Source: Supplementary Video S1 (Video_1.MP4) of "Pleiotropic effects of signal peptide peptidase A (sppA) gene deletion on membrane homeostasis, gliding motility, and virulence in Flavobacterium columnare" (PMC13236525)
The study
F. columnare is a rod-shaped bacterium that causes columnaris disease in freshwater fish. The authors delete sppA, which encodes signal peptide peptidase A, a membrane protease that degrades signal peptides left over after protein export, and compare the mutant with its parent.

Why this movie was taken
To compare single-cell behaviour on glass in three strains: wild type (HLCZX-1), the deletion mutant (ΔsppA), and the mutant carrying sppA on plasmid pCP23 (C-sppA). Cells grown overnight in 1/10 MS broth were put in glass tunnel slides, left for 5 min and filmed at 25 °C by light microscopy. No fluorescent marker is described; cells are dark rods on a pale background. Three 30 s sequences are shown, apparently one after another; the last frame is labelled C-sppA. The first frame has no strain label, so wild type first is likely but not certain. The clock reads 00:00 s in the first frame and 29:55 s in the last, and probably restarts for each strain. Scale bar 10 µm.

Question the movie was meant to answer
Do cells of the three strains move on glass, and does their movement differ?

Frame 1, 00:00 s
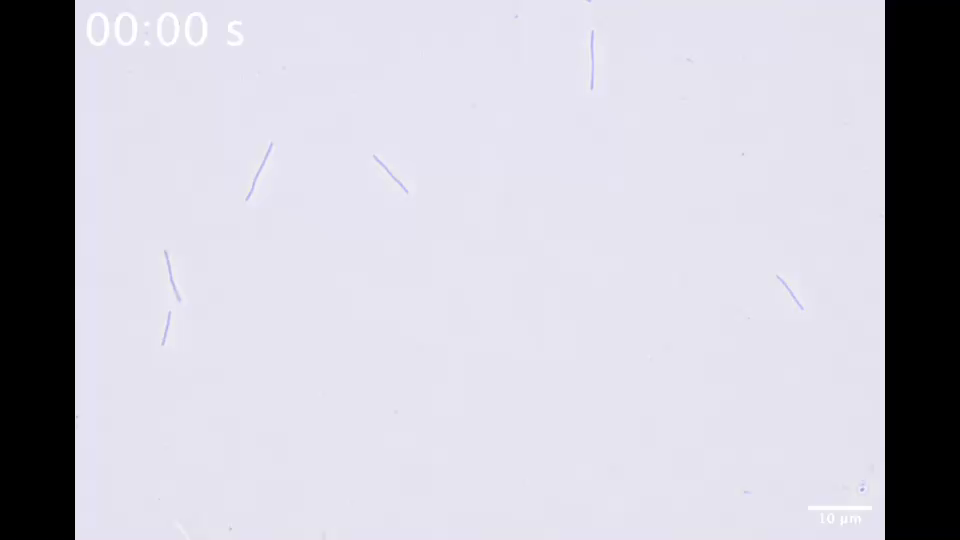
These are single Flavobacterium columnare cells, long thin rods with no flagella that travel over surfaces by gliding. In the better-studied relative F. johnsoniae, the inner-membrane proteins GldL and GldM use the proton motive force to drive adhesins such as SprB along a helical track on the cell surface. When an adhesin grips the glass, the cell body is pushed forward, usually along its long axis. SprB reaches the surface in two steps: the Sec pathway takes it across the inner membrane, where its signal peptide is cut off, and the type IX secretion system takes it across the outer membrane. SppA would clear the leftover signal peptides from the membrane. Losing it could therefore disturb export or the membrane that powers the motor, or it could leave gliding untouched; comparing the three strains tests this.

At time zero, six well-separated rods, about 5–10 µm long, lie in focus with their full lengths parallel to the glass, so they are probably on or very near it. They point in different directions, giving no sign of flow alignment, and two lie almost end to end, perhaps recent sisters. A still cannot show whether any is gliding. This is probably wild type, but the frame carries no strain label.

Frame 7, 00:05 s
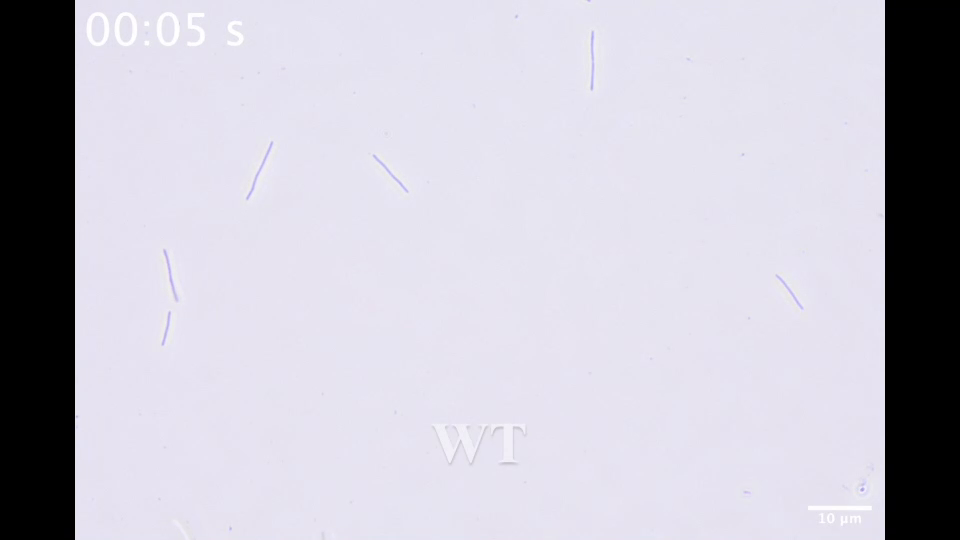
These are wild-type cells, now confirmed by the label, and any gliding so far is at the limit of what can be resolved. Only about 0.1–0.2 s has passed. F. johnsoniae glides at about 1.7 µm/s on glass [PMC8986121], which would carry a cell only about 0.2–0.3 µm in that time. Three rods shift by about 0.1 µm along their long axes, which is what motors already running would give, but compression in the first frame makes so small a step uncertain.

The longer cell of the end-to-end pair changes most: its end nearest its neighbour swings sideways by roughly 0.4 µm and its bend straightens, while its other end barely shifts. That end is probably loosely held, with its slight blur hinting that it sits just off the glass. Thermal motion could flex a thin rod this much so quickly. Adhesin-driven pulling is possible, but one sideways swing cannot show it.

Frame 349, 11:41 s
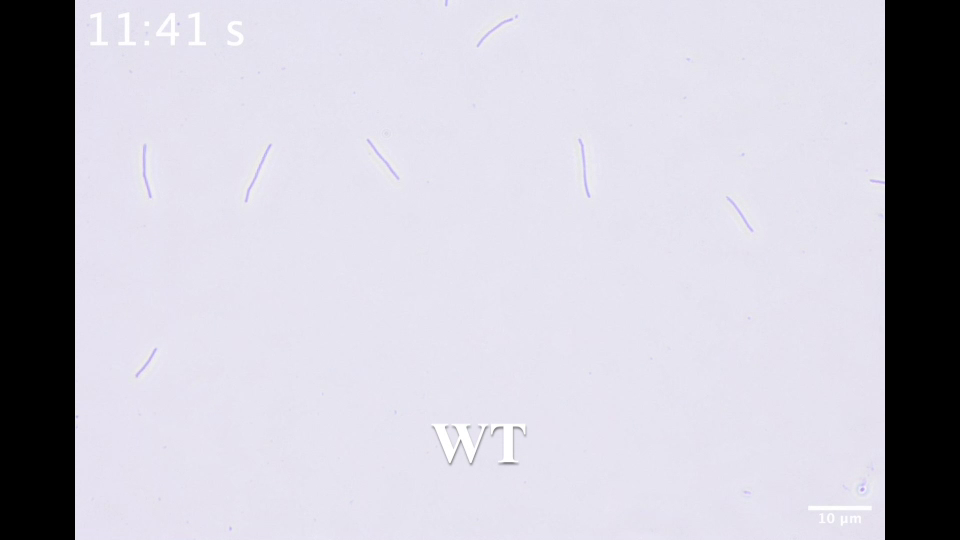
Wild-type cells are gliding: over about 11.4 s all six original rods travel under their own power, mostly along their long axes. Passive flow or stage drift can't explain this, because the cells go different ways while debris on the glass stays put.

Three rods make steady runs of about 14–17 µm (1.3–1.5 µm/s), close to F. johnsoniae speeds, and more cells glide into view. The end-to-end pair parts in opposite directions, the longer cell fast and its shorter neighbour at roughly 0.5 µm/s with pauses. The end that swung earlier is the longer cell's trailing end, consistent with loose attachment. As this cell advances it bends and turns, perhaps because its grip is uneven along its length.

Two other cells shuttle back and forth over a few micrometres, so their small net displacement hides active motors. In F. johnsoniae, adhesins run both ways along a looped track, so these reversals probably reflect a change in which adhesins grip the glass.

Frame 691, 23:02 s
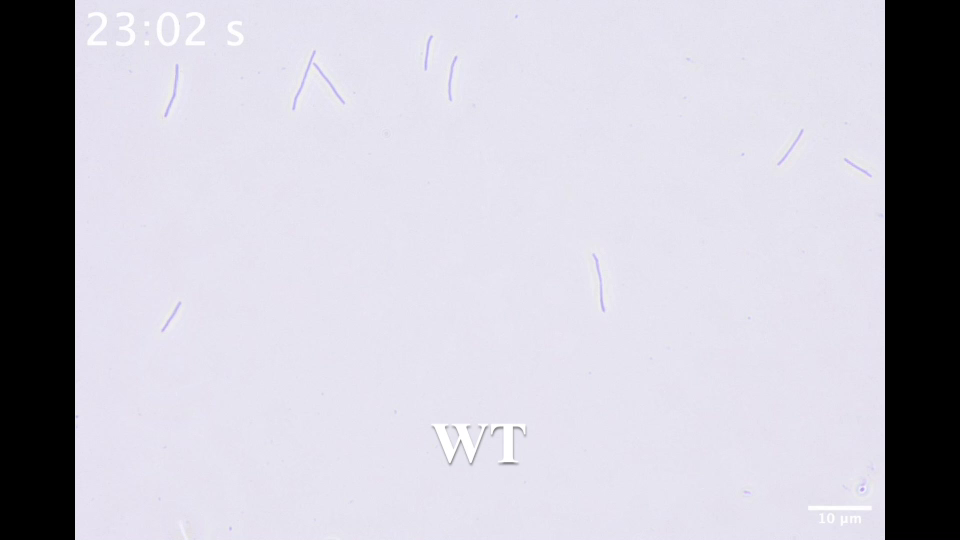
The wild-type motors keep working. Each cell still steers and pauses independently, and all six central rods travel about 8–18 µm in about 11.4 s. One runs steadily at about 1.6 µm/s, while another creeps for roughly 4 s, then speeds up to about 1.7 µm/s. The shorter cell of the original pair reverses early on, covers about 8 µm back the other way, then stalls for the last few seconds while its neighbours keep moving. Loss of cellular energy would be unlikely to switch on and off like this, so the pauses probably reflect adhesins losing their grip or pulling against each other.

One rod swings about 70° within 2 s before gliding off in its new direction. Its leading end blurs and sweeps round while its trailing pole stays put, so it pivots about a polar attachment, as F. columnare has been seen to do before [PMC5879114].

Another keeps a kink near mid-cell, but the bend switches sides several times as it advances. The kink may be a flexible future division site. Alternatively, a fixed bend may be rolling over, since F. johnsoniae cells rotate as they glide [PMC9870892].

Two rods now meet near their leading ends, with no visible response yet.

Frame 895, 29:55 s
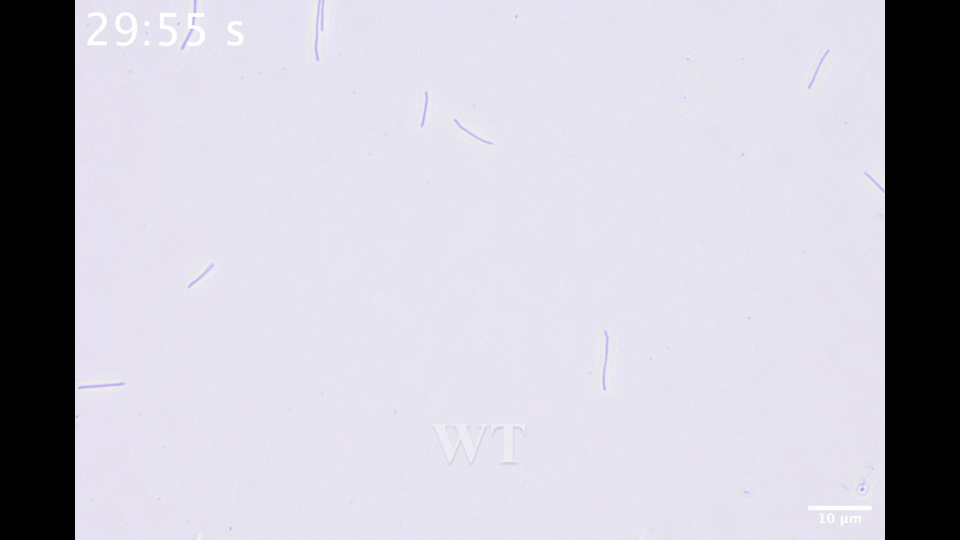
The wild-type rods glide to the end of their sequence, and physical contact does not stop them at once. The two that met first cross, then swing into line and lie side by side within about 4 s, and travel the same way at about 1.5–1.7 µm/s. In the last 1.5 s the longer one stalls and backs up by about 1 µm while the shorter one glides on past it. Steric alignment of two stiff rods could explain the pairing, and adhesins briefly gripping the neighbour's surface might help. Either way, their parting in opposite directions shows that each cell keeps its own drive.

Other rods run about 12.5–13.5 µm in 6.8 s (1.8–2.0 µm/s). One cell arcs through roughly 65° along its path, and another idles for about 2 s before gliding again, so its stall was reversible. The central cell's bent trailing tip changes sides as it advances; this fits body rolling, but a loosely held tip could also swing.

The fading label suggests the wild-type sequence is ending. It sets the baseline for ΔsppA: nearly every cell motile, at 1–2 µm/s when running, with pauses, turns and reversals.

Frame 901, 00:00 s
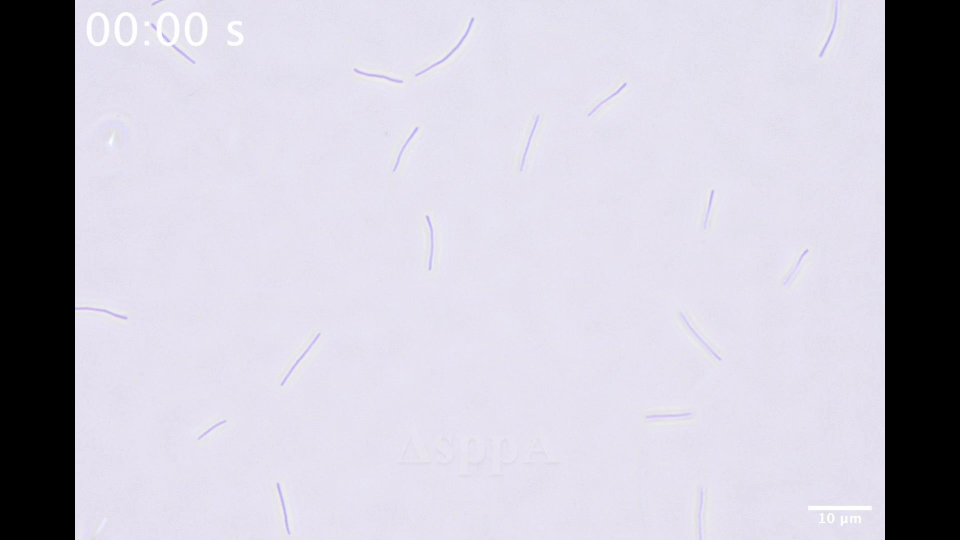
These are now ΔsppA cells, as the emerging label shows, so none of the change in position is movement: this is a different population with its clock restarted.

Without SppA, the bacteria still build slender, separate rods, mostly about 6–10 µm long like the wild type. None is visibly swollen, rounded or chained, so deleting sppA has not grossly disrupted envelope growth or division. The longest cell, a curved rod of about 13 µm, may simply be close to dividing.

About 17 rods lie in or partly in this field, against roughly ten at the end of the wild-type sequence. The mutant can therefore probably still settle on glass, but one field cannot show that it attaches better. Several rods are paler, and one fades toward one end, which suggests it tilts off the glass, although uneven focus could do the same.

Motility is untested here. A failed motor or adhesin export should leave cells fixed or jiggling in place; intact gliding should give independent runs near 1–2 µm/s.

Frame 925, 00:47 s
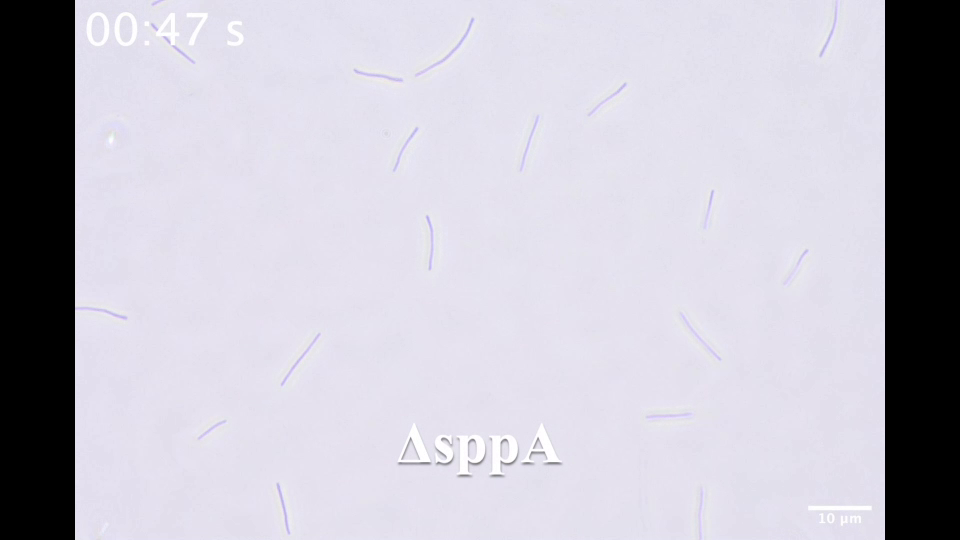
The ΔsppA cells have not visibly started gliding. About 0.8 s has passed, and a wild-type cell running at 1–2 µm/s would have covered about 0.8–1.6 µm. That is enough to resolve here, yet every rod keeps its position to within about 0.1 µm. Wild-type cells paused too, but one by one while neighbours ran, so a whole field still at once hints at a shared defect. Less than a second is too short to prove it.

The cells also show little jiggle. Unattached rods should drift by a few tenths of a micrometre in this time, so even the paler ones are probably held by the glass, although compression can hide small tremors. Attachment without propulsion would fit a motor short of proton motive force, or too few mobile adhesins at the surface if uncleared signal peptides impair export. Stillness alone cannot separate these possibilities.

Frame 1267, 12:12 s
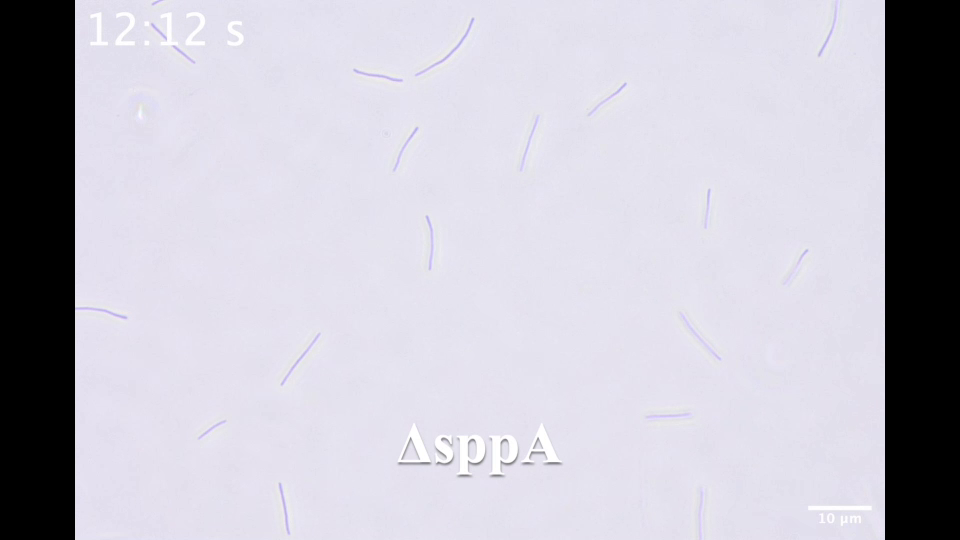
Without SppA, gliding has failed across this whole field: over about 11.4 s none of the roughly 17 rods makes a run. Wild-type cells covered up to 14–17 µm in a similar time, and their stalls lasted only a few seconds, so coincident pausing no longer explains the stillness. The ΔsppA cells also show no shuttling.

The mutants remain attached to the glass. One short, paler rod turns about 7° early on, its free end shifting roughly 0.5 µm while the other stays put. That suggests a loose end moved thermally, with no net propulsion. Meanwhile a bright, out-of-focus body, probably a suspended cell, drifts about 6 µm and changes orientation, as an unattached particle would.

So attachment and propulsion have come apart. Perhaps leftover signal peptides disturb the inner membrane that powers GldL/GldM, or limit export of mobile adhesins while other surface contacts hold the cell. The movie cannot distinguish these; C-sppA will test whether losing sppA is the cause.

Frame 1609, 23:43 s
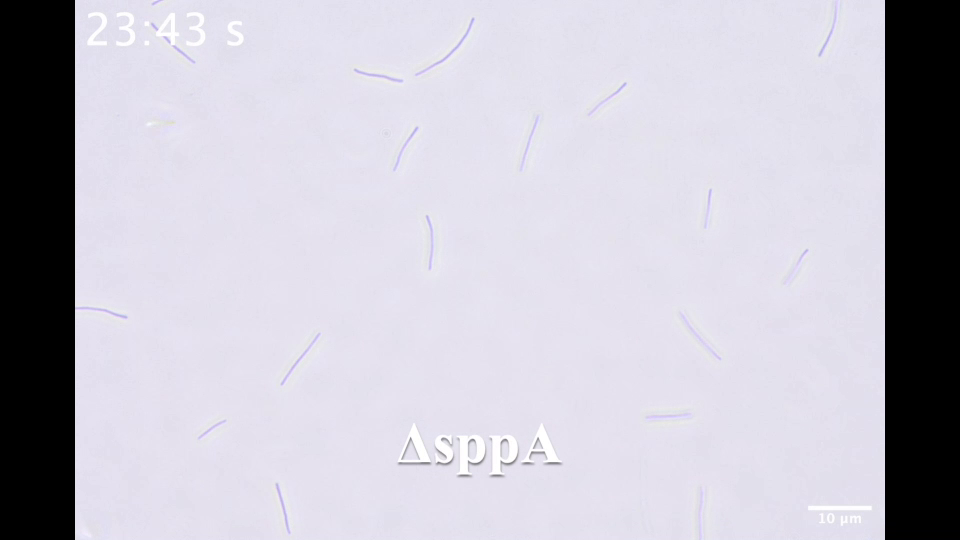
The ΔsppA cells stay anchored and unpropelled, so the gliding failure has now lasted over 23 s. None of the roughly 17 rods runs, reverses or pivots into a new heading, whereas the longest wild-type stalls lasted a few seconds.

What movement remains looks passive. One rod near the edge of the field swings one end about 0.5 µm late in the interval, while its other end stays in place; the short, paler rod's loose end shifts about 0.3 µm. Such small swings fit thermal motion about a local attachment, though a weak residual motor pull cannot be excluded.

The suspended body now shows a curved rod shape, strengthening its identification as a cell. It turns by roughly 90° and drifts about 3–4 µm, close to what Brownian motion predicts for a rod about 5 µm long. The medium therefore lets cells move freely, and contact with the glass is what holds the others. Without SppA, the adhesive contacts persist but are not converted into forward travel.

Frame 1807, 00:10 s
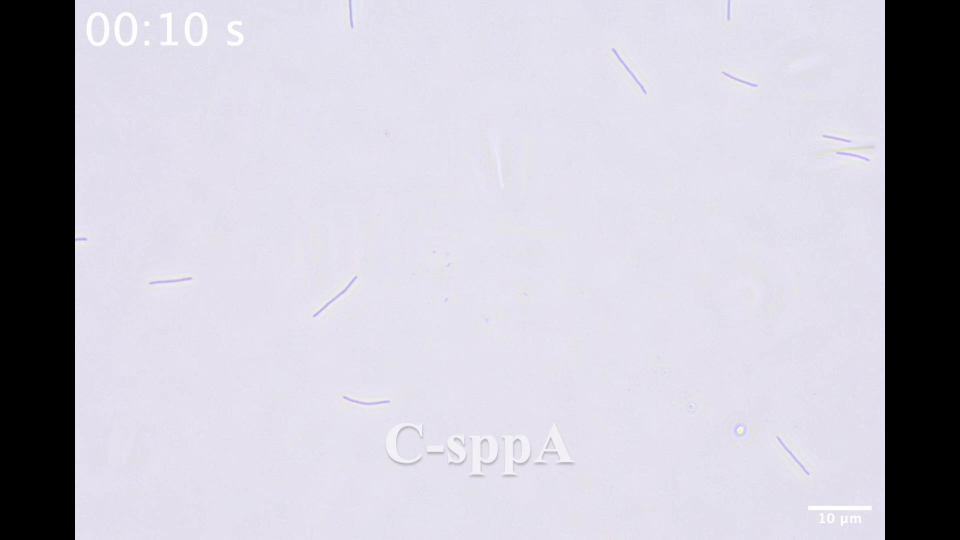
The ΔsppA cells stay unpropelled to the end of their sequence: none glides, reverses or takes a new heading through 29:55. Over nearly 30 s, every wild-type cell followed from the start had moved, so the absence of gliding is shared across this mutant field. Only the suspended cell keeps turning, drifting little and fading from focus.

The population is now C-sppA, the mutant carrying sppA on pCP23, so the new positions are not movement. About 11 rods lie in focus wholly or partly in view, mostly 4–9 µm long, with no obvious chaining or swelling. Several blurred bodies are probably cells still suspended. The isolated small ring could be a rounded cell or debris.

Only about 0.2 s has passed, so rescue is untested. Independent runs near 1–2 µm/s would tie the defect to losing sppA; continued stillness could mean poor plasmid expression or a second mutation.

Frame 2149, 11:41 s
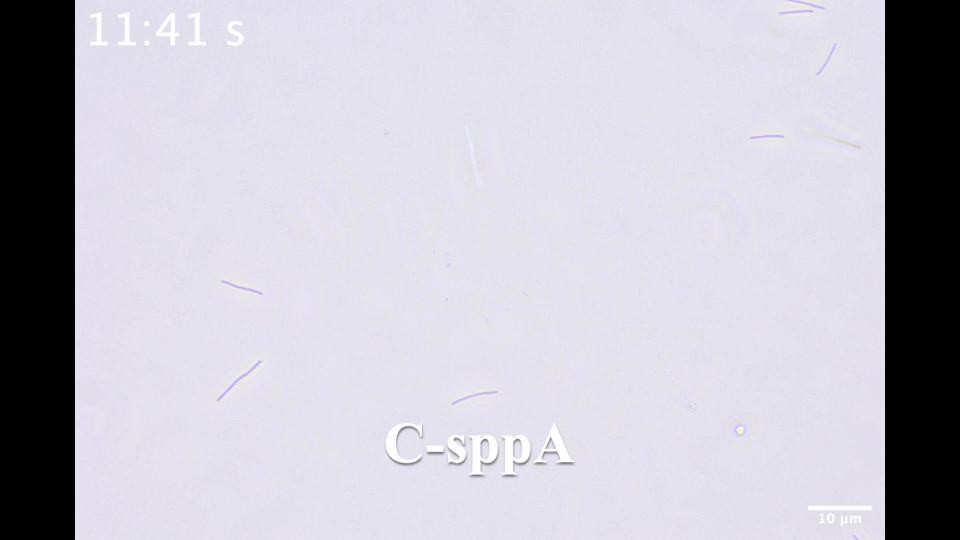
Putting sppA back restores gliding: every rod on the glass in the starting C-sppA field that can be followed travels, in different directions, while the debris and the small ring stay put. Over about 11.5 s, one rod covers roughly 20 µm (1.7 µm/s), another 17 µm and a third about 11 µm, within the wild-type range. Several others glide out of view.

Steering and pausing return too. One cell arcs through about 80°, and two neighbours beside a suspended filament part in opposite directions. The 17 µm runner stalls for about 2 s as its leading end blurs and its body swings, then resumes near 2 µm/s; probably that pole lost its grip on the glass.

Rescue makes a second mutation an unlikely cause and ties the defect to losing SppA. It does not show whether SppA sustains adhesin export or motor energy.

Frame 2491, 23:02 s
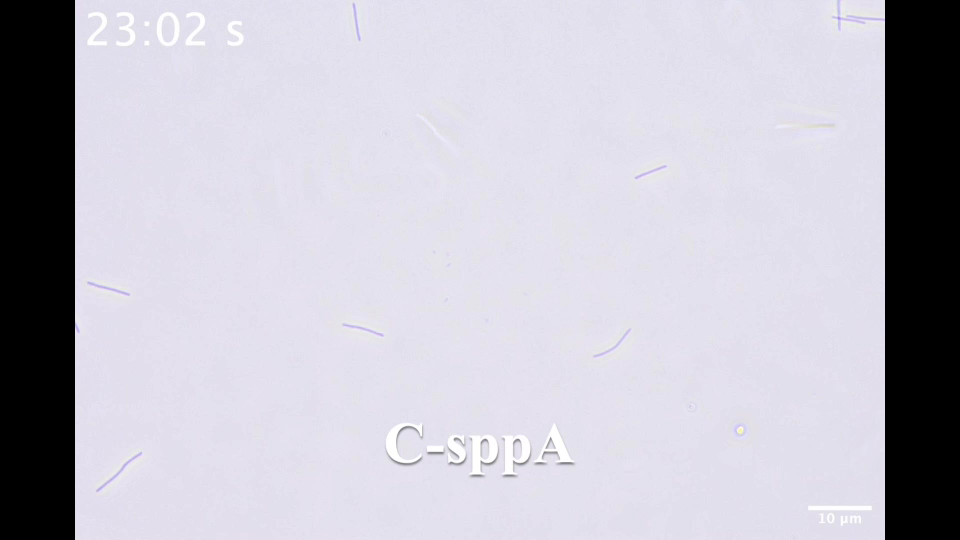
The complemented cells keep gliding, so sppA on the plasmid restores sustained drive, not just a brief burst. Four followed rods cover about 20–24 µm in 11.4 s (1.7–2.1 µm/s), lengthwise on separate headings, and others glide in from the edges. These averages match or slightly exceed the wild-type runs, but one field per strain cannot show that the plasmid makes cells faster.

Speed control looks normal too: one rod slows to about 1 µm/s for 2 s, then exceeds 2 µm/s. Another glides across two neighbours but does not clear them. Its rear pole stops just short of the crossing and stays put for the last 2 s, while its front swings from side to side and blurs. Probably its front has lost the glass and its rear pole still holds, although drag from the crossed neighbours could also have slowed it.

The central rod's bend flips sides at least three times as it advances. That favours a curved body rolling about its axis, as expected if adhesins follow a helical track, although flexing remains possible.

The blurred suspended filaments only turn and drift, one largely sideways, so propulsion still requires contact with the glass.

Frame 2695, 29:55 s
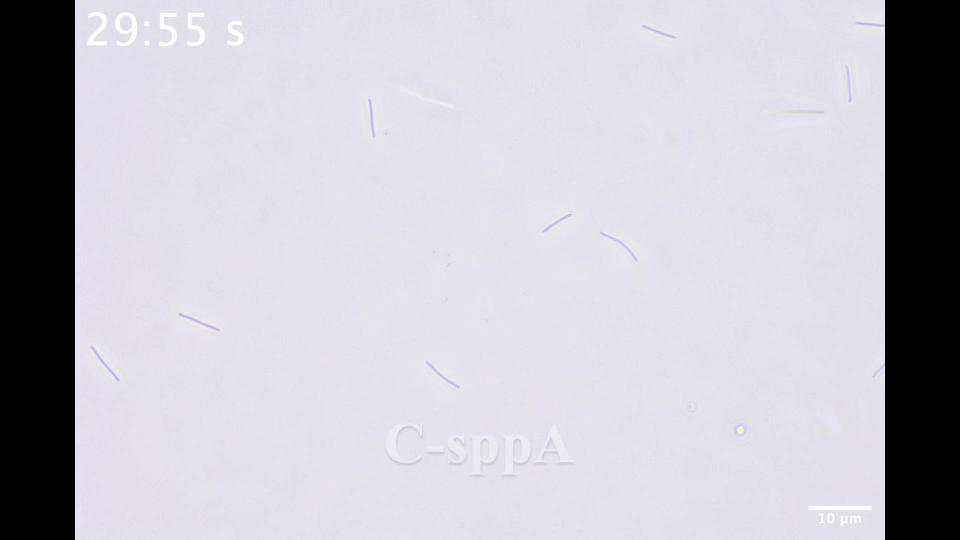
The complemented cells glide to the end of their sequence, so plasmid-borne sppA keeps the machinery driving for the full 30 s. Five followed rods cover about 14–17 µm in 6.9 s (2.1–2.5 µm/s) on separate headings. They also slow and speed up together, which points to uneven frame timing, so their short bursts should not be read as changes in the motor.

The rod stalled across two neighbours turns right over. Its front lifts, the body shrinks to a dark spot as if standing on its rear pole, and within about 1 s the cell lies down pointing almost the opposite way. It then glides off at about 1.6 µm/s, leaving the neighbours behind. The held pole acted as a pivot, so a cell can turn back by flipping its body, probably without reversing its motors.

One curved rod turns through about 100° with its concave side facing the inside of its path; its bend no longer flips. Several adhesins gripping along its length could hold it in that arc. The central rod's bend still flips, so if flipping means rolling, rolling may vary between cells. The suspended filaments only drift and turn.

Together, the fields show gliding in wild type, attachment without gliding in ΔsppA, and gliding again in C-sppA. SppA is therefore needed for gliding here, but whether it supports adhesin export, motor energy or another step remains open.

